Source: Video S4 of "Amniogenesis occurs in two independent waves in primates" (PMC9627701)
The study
The authors use human pluripotent stem cells (hPSCs) in different states, from naive (like the preimplantation epiblast) towards primed (like the later epiblast), to model how the amnion is specified in the human embryo. Cells are differentiated in "AP" medium: A8301 (inhibits ALK4/5/7, so TGF-beta/NODAL signalling) plus PD0325901 (inhibits MAPK signalling).

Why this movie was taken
To compare two starting states of the human embryo-derived line HNES1 in the same AP condition. Left panel: naive hPSCs. Right panel: partially primed hPSCs, taken through 3 days of the naive-to-primed transition before AP. Greyscale time-lapse, apparently bright field, with no fluorescent marker. Each panel appears to be a stitched scan of many tiles, so the regular grid of shading and repeated bright spots is probably from imaging. The printed clock gives duration of differentiation, from 49:00 to 73:40 (h:min), about 20 min per frame if evenly spaced. No scale bar is shown.

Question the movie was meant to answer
How do the cultures in the two panels look and change over this period in AP, and do they differ?

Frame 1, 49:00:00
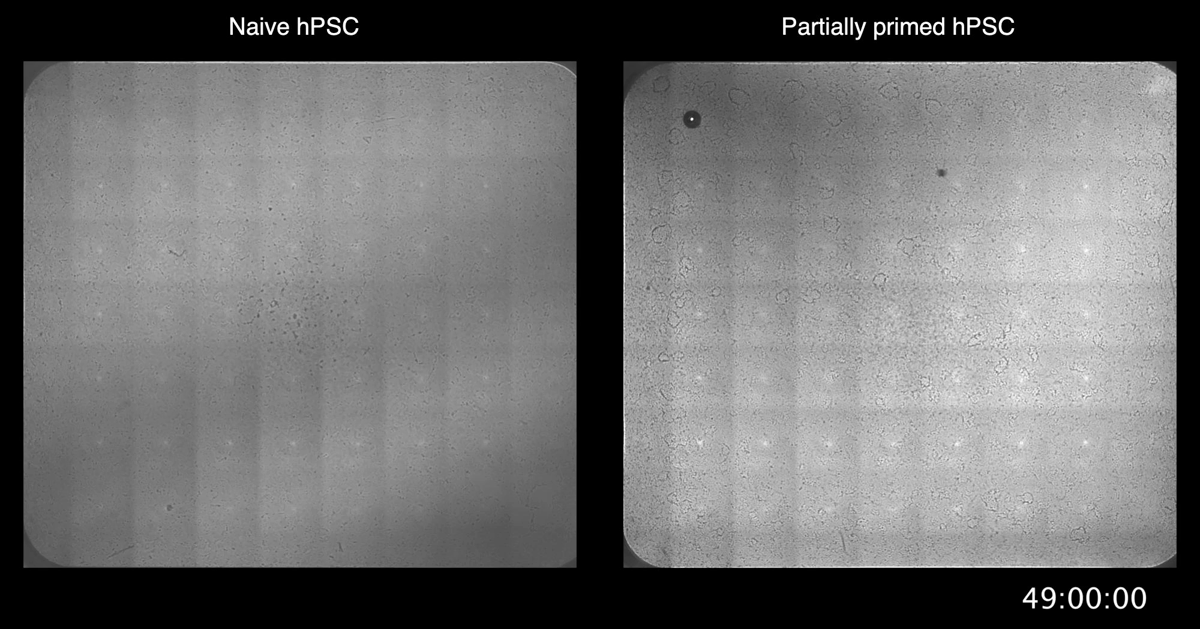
Human pluripotent cells are being pushed out of self-renewal from two developmental starting points. Naive cells resemble preimplantation epiblast, while the partially primed cells have spent three days moving toward the later epiblast. AP medium deprives both of the same signals: A8301 blocks the ALK4/5/7 receptors that carry NODAL/activin and TGF-beta signals, and PD0325901 blocks MEK and so ERK activation. In other work, naive human cells treated this way can form trophectoderm, whereas later epiblast-like cells lose that option and can turn toward amnion. Because the medium is shared, the comparison asks whether the starting state changes the response.

After 49 hours in AP, the cultures already differ. The partially primed culture has many closed, often scalloped outlines of varied size, scattered through a finely granular background that is probably cells. These could be borders of compact epithelial patches, the rims of domes lifted by fluid pumped beneath a sealed epithelium, or gaps in the layer; one still frame cannot decide. The naive culture looks finer-grained and lacks such outlines, with only a loose central group of dark spots, possibly rounded cells or clumps. Its lower contrast may hide some structure, and without a marker, neither culture's identity can be read from shape.

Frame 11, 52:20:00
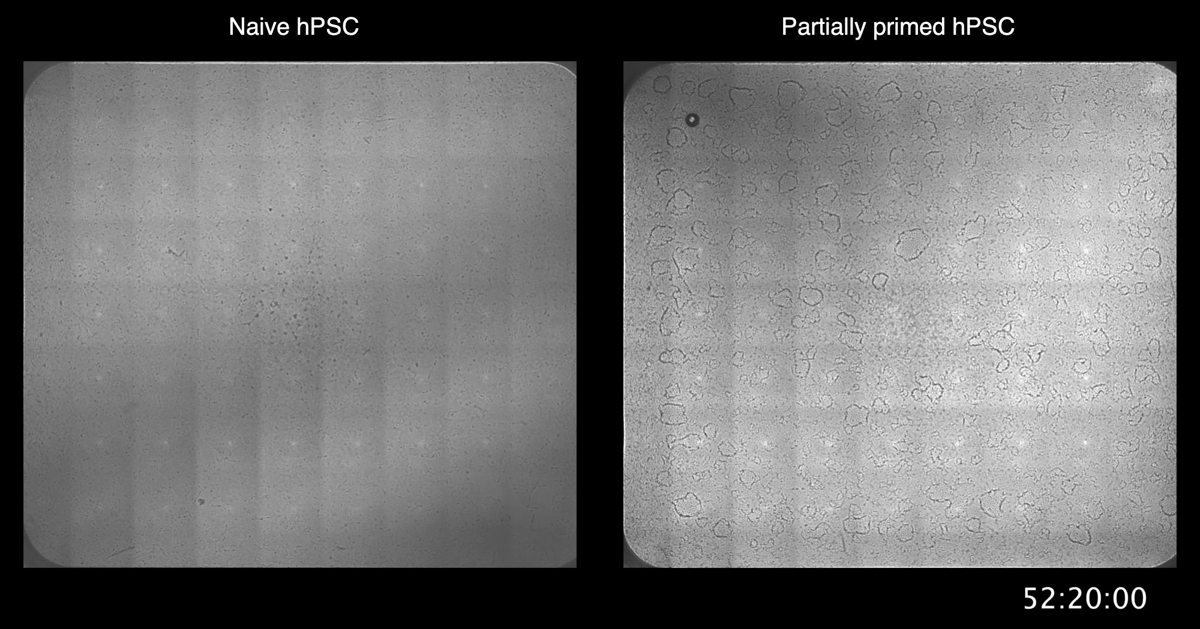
The partially primed cells are remodelling their sheet quickly, while the naive culture shows no clear change. Over these 3 h 20 min, closed outlines in the partially primed culture become more numerous, broader and sharper. They enlarge gradually and largely in place: an irregular, faint outline above the centre widens and rounds into one of the largest, while new ones emerge among its neighbours.

Division alone would struggle to enlarge patches this much in a few hours, so growing colony borders now seem less likely. Doming fits better: cells sealed by tight junctions probably pump ions toward their basal side, water follows, and the sheet lifts off the dish, its steepening rim bending more light. Gaps pulled open by contractile cells remain possible, since I cannot tell whether cells cover the interiors.

The naive culture keeps its fine grain and central dark spots, so the shared medium alone does not trigger this behaviour by now; starting state appears to matter.

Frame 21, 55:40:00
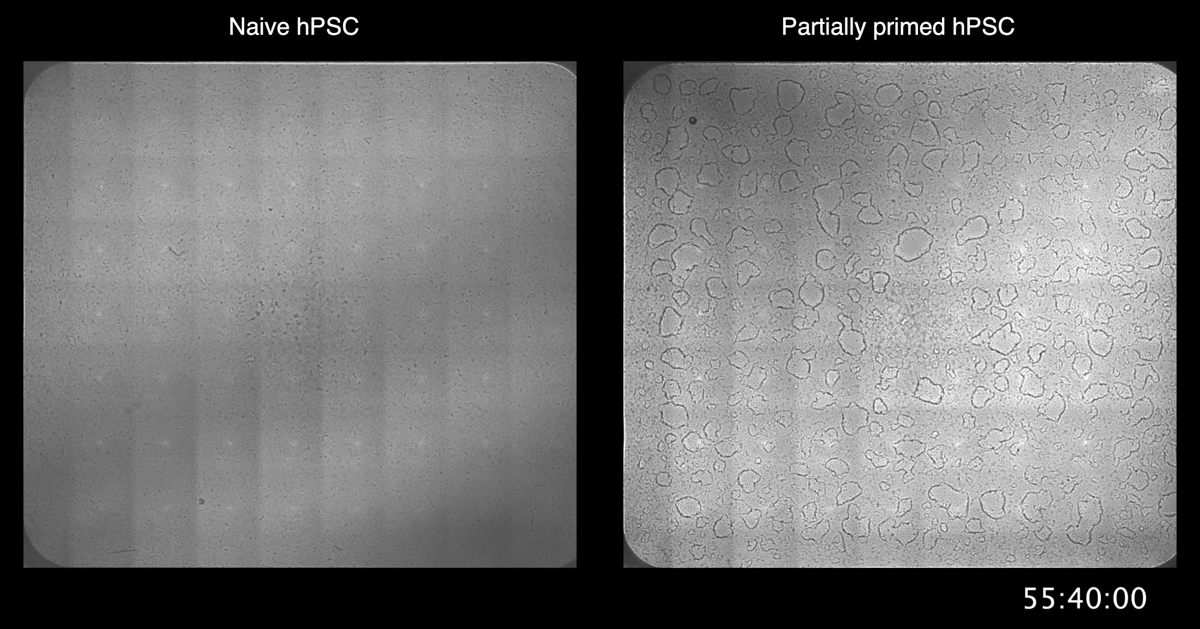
The partially primed sheet is still changing all over, and its enclosed areas now behave more like inflating compartments. Small, ragged outlines widen steadily and close into smoother ovals, the large one above the centre becomes fuller, and new ones appear even where the sheet was nearly plain. Neighbouring areas mostly keep their places as they grow, and some lobed clusters seem to open into a single space.

Rounding suggests pressure spreading evenly beneath a sealed epithelium, probably as ion pumping draws water under it and peels weak attachments from the dish. The larger interiors have lost their grain, as cells lifted out of focus would, but bare gaps would also look smooth, so doming remains an inference. The mottled centre forms few outlines, perhaps because local cell density affects sealing or adhesion.

The naive-derived cells make their first, isolated move. Two tiny rings, one near the left side and one just below the spotted centre, become recognisable from about 54:20 and are distinct by 55:40, while the rest of that culture stays plain. A few patches have therefore reached this step at least five hours after the primed cells, which already had outlines at 49 h.

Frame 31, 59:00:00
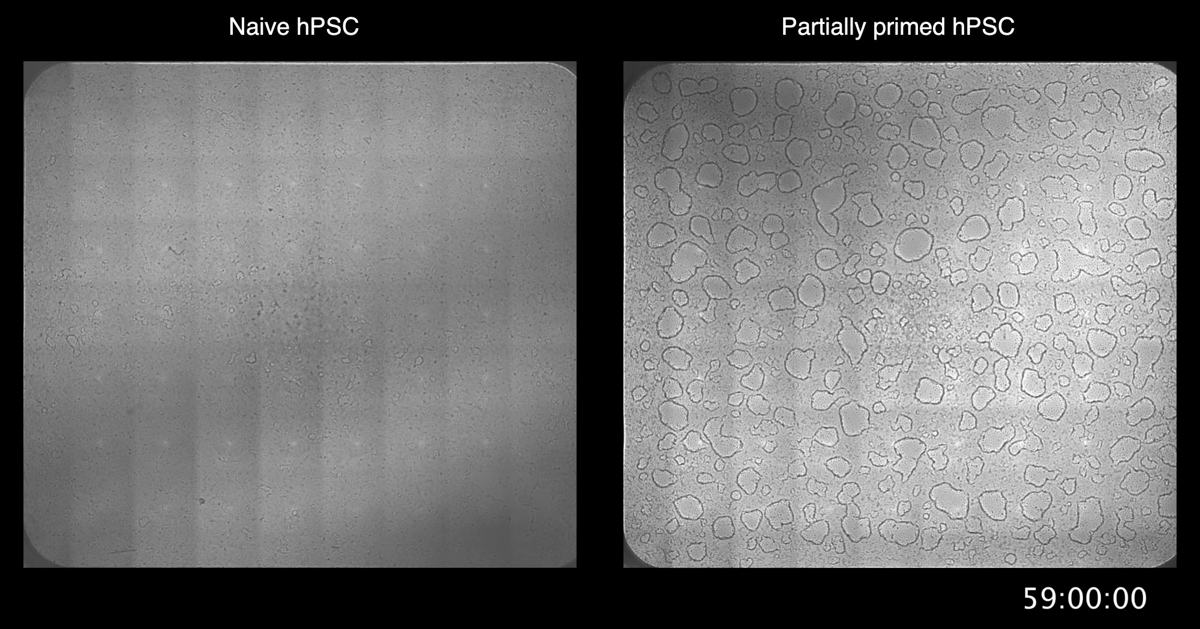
The partially primed sheet is now rounding and joining its existing compartments while small new ones still open between them. Ragged, lobed clusters resolve into smooth-rimmed ovals, and neighbours fuse: near the upper left, two touching compartments lose the border between them and become one waisted space. The large oval above the centre hardly widens. That slowdown would fit fluid pressure coming into balance with sheet tension and adhesion at the rim. Fusion probably occurs where the attached strip between two domes peels away. To the right of centre, a wide space opens with pointed corners, as if still pinned at a few attachments. Some interiors show faint stippling, possibly cells overhead, which would favour domes over bare gaps. The mottled centre now has small rounded outlines too, so its cells seem delayed rather than incapable.

The naive-derived cells have clearly begun the same behaviour. From the first two rings, small irregular outlines multiply to dozens, most distinct near the left side and below and around the spotted centre, with fainter ones toward the top, the right edge and the bottom. They arise at separate sites, so the starting state seems to alter timing or extent rather than all-or-none ability; they do not reveal cell identity.

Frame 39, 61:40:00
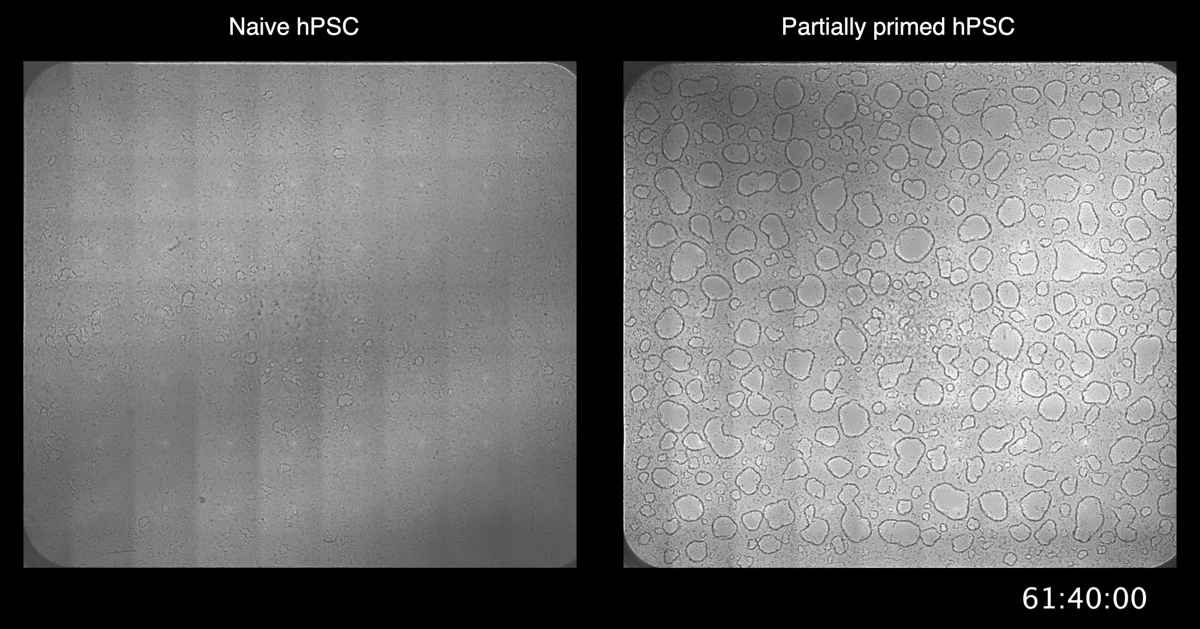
The naive-derived cells are now joining in across most of their culture. The outlines of the last note persist, sharpen and multiply, and they now lie along the top, the right edge and the bottom as well as near the left side and around the spotted centre. They are small, mostly closed and irregular, much like the early outlines in the partially primed culture. Naive-derived cells have therefore probably begun to seal and pump fluid too, starting at least five hours after the primed cells. That favours a difference in timing over a lack of ability, but does not imply a shared fate: trophectoderm also pumps fluid, to form the blastocoel, so both trophectoderm and amnion could dome.

The partially primed sheet has passed its fastest phase. Its large domes, if that is what they are, gain only about 5% in width, while small ones still fill and round between them. Near the upper left, the fused, waisted compartment fills out at its neck, and the pointed space right of centre gains a smoother, more continuous rim, as if pinned attachments are releasing.

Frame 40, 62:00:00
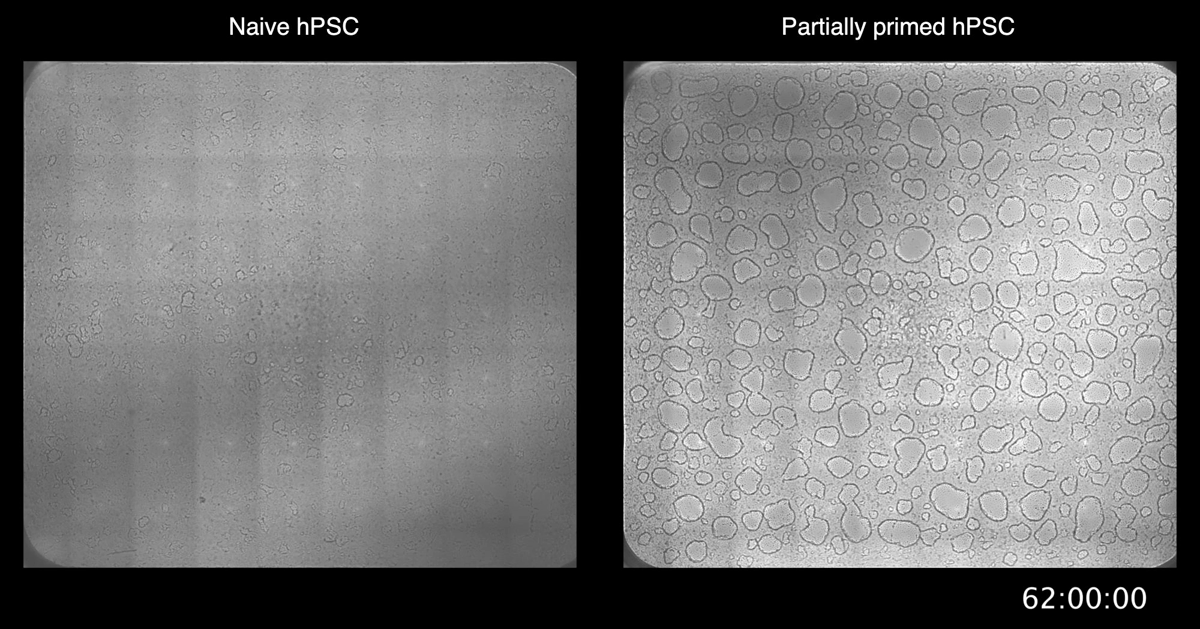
Neither culture changes clearly over these 20 minutes. In the partially primed sheet, nearly every compartment keeps its place, width and outline, including the waisted one near the upper left and the pointed space right of centre. None collapses, and I see no definite new fusion. Outlines fade at the upper left corner, but the lighting there shifts too, so this is not good evidence of flattening.

If these are domes, their cells are holding a seal, with fluid entry probably close to balancing leakage and sheet tension. Domes in other epithelia can deflate abruptly when a junction leaks, and nothing like that shows here. The stability also agrees with remodelling that takes hours, though stable gaps would look the same.

The naive culture keeps its small, irregular outlines, scattered over most of its area outside the spotted centre, without obvious enlargement. Their persistence supports a real, late onset, but one interval is too short to judge its rate.

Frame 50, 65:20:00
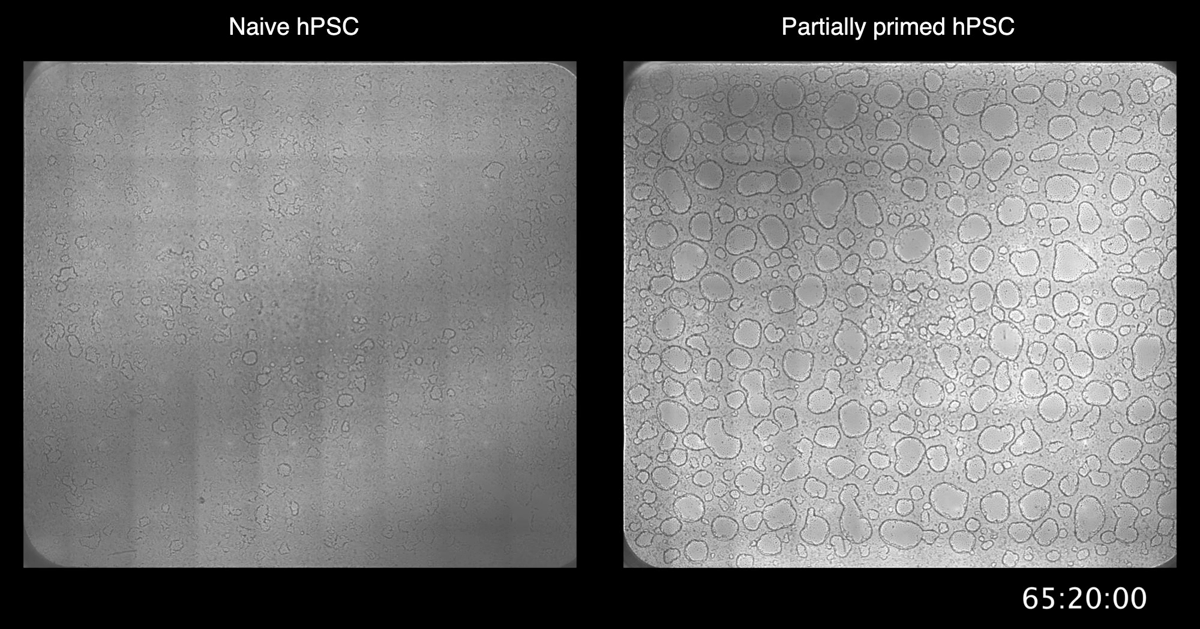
The naive-derived cells are now changing across their whole culture except its spotted centre. Small outlines thicken in number along the top, bottom and both sides, and crowd around the centre without filling it. They arise in many separate places rather than spreading from one focus, so cells probably reach the same step locally, perhaps as junctions seal and fluid transport matures. Most remain small and ragged, like the early primed outlines, which strengthens the case for a delayed start but still says nothing about fate.

The partially primed sheet mainly rounds, fills in and joins up. Its large compartments widen by only about 7%, while smaller ones swell between them. The waisted compartment near the upper left becomes a smoother oval, and below the middle near the left side another touching pair loses its shared border and becomes one long space. The pointed space right of centre draws in its far corner without obviously enlarging. Pressure and tension evening out around a sealed dome would explain this, although a partly closing gap could also lose its corners. No large compartment clearly collapses.

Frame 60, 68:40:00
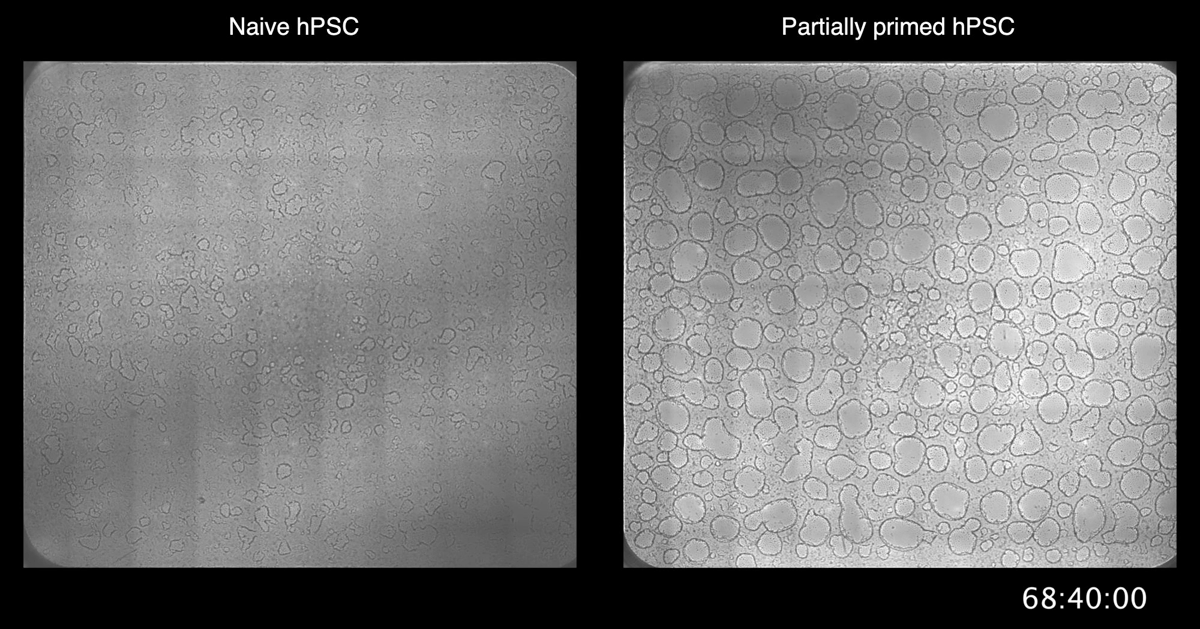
The naive-derived cells are still moving into the new behaviour, while the large primed compartments approach their plateau. In the naive culture, closed outlines become more numerous and clearer across most of the field. Several widen from ragged specks into small rings or lobed loops, much as early primed compartments did; those that can be followed gain nearly half again in area. This happens gradually and at scattered sites, as if local patches of cells are sealing and beginning to trap fluid.

Delay alone may not explain the difference, though. About 14 hours after their first rings, the naive compartments remain only about half as wide as those the primed cells had built by 59 h. Slower ion transport, leakier junctions or firmer attachment to the dish could each contribute.

In the primed sheet, large compartments widen by about 7%, and near the upper left two touching ones lose the border between them and join. The pointed space right of centre becomes blunter. The large oval above the centre has a fainter rim because it has separated into two lines: a smooth outer contour that keeps moving outward and a ragged inner one that stays put. A dome wall bulging beyond its line of attachment would do this, so the oval is probably still inflating, not deflating.

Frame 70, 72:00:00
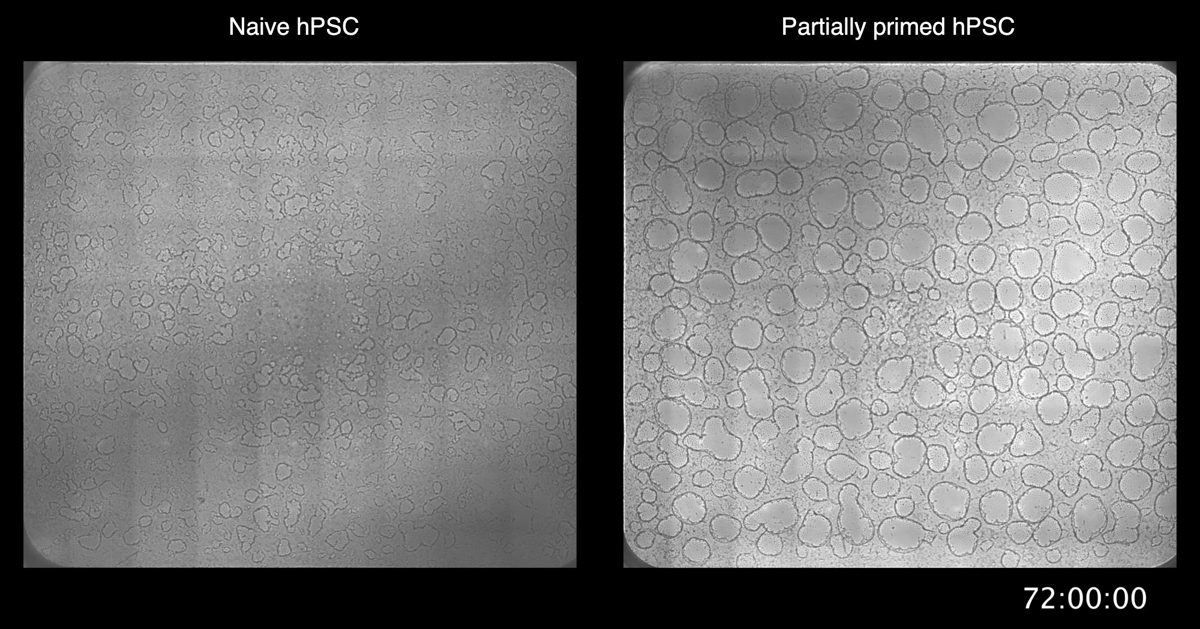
The two cultures are in different phases: naive-derived compartments are multiplying and widening, while the primed sheet keeps its large compartments but begins to lose small ones. In the naive culture, new outlines become distinct between existing ones, everywhere except the spotted centre. Those that can be followed gain about half again in area, and some touching ones merge into larger lobed spaces. Fluid probably keeps collecting under patches that have sealed. They are still much smaller than the primed ones, but their growth has not stalled, so slow or late filling explains the difference at least as well as a fixed limit on size.

In the primed sheet, large compartments gain about 4% in width and most close neighbours stay separate. Between them, many of the smallest compartments lose their dark, continuous rims and some fade into the background. The large rims stay crisp, so a general loss of focus is unlikely. If these are domes, the small ones are probably deflating, through leaks or by giving up fluid to larger neighbours; in models of connected lumens, higher pressure in small ones drives such coarsening (PMC8445475). Small gaps closing could look similar. The pointed space right of centre keeps its blunt, three-sided form, so some attachments may still hold.

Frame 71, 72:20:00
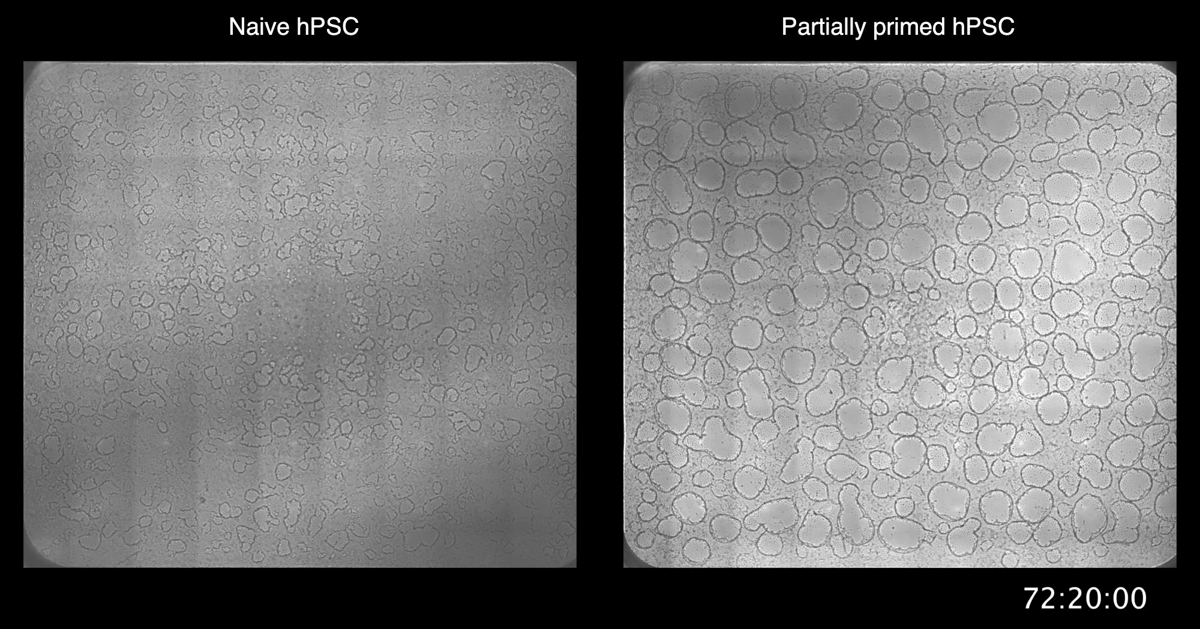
Neither culture takes a clear new step in these 20 minutes, so both are changing slowly, if at all, on this timescale. In the partially primed sheet, touching compartments right of centre stay divided by a thin shared border, lobed ones keep their notches, and the blunt three-sided space holds its shape. If these are domes, the strips of cells between them are probably still attached firmly enough to resist the pressure on either side, while pumping roughly matches leakage. I see no collapse or fusion.

Several smaller or fainter compartments keep a stippled interior, while many of the largest are smoother. Cells rising progressively out of focus as a dome inflates could produce that range, which modestly favours doming, although debris on bare dish could also look stippled.

The naive culture keeps its many small, irregular outlines. Those that can be followed gain about 2% in area, while primed ones gain nothing measurable. That small difference fits continued filling in the naive culture, at a pace visible only over hours.

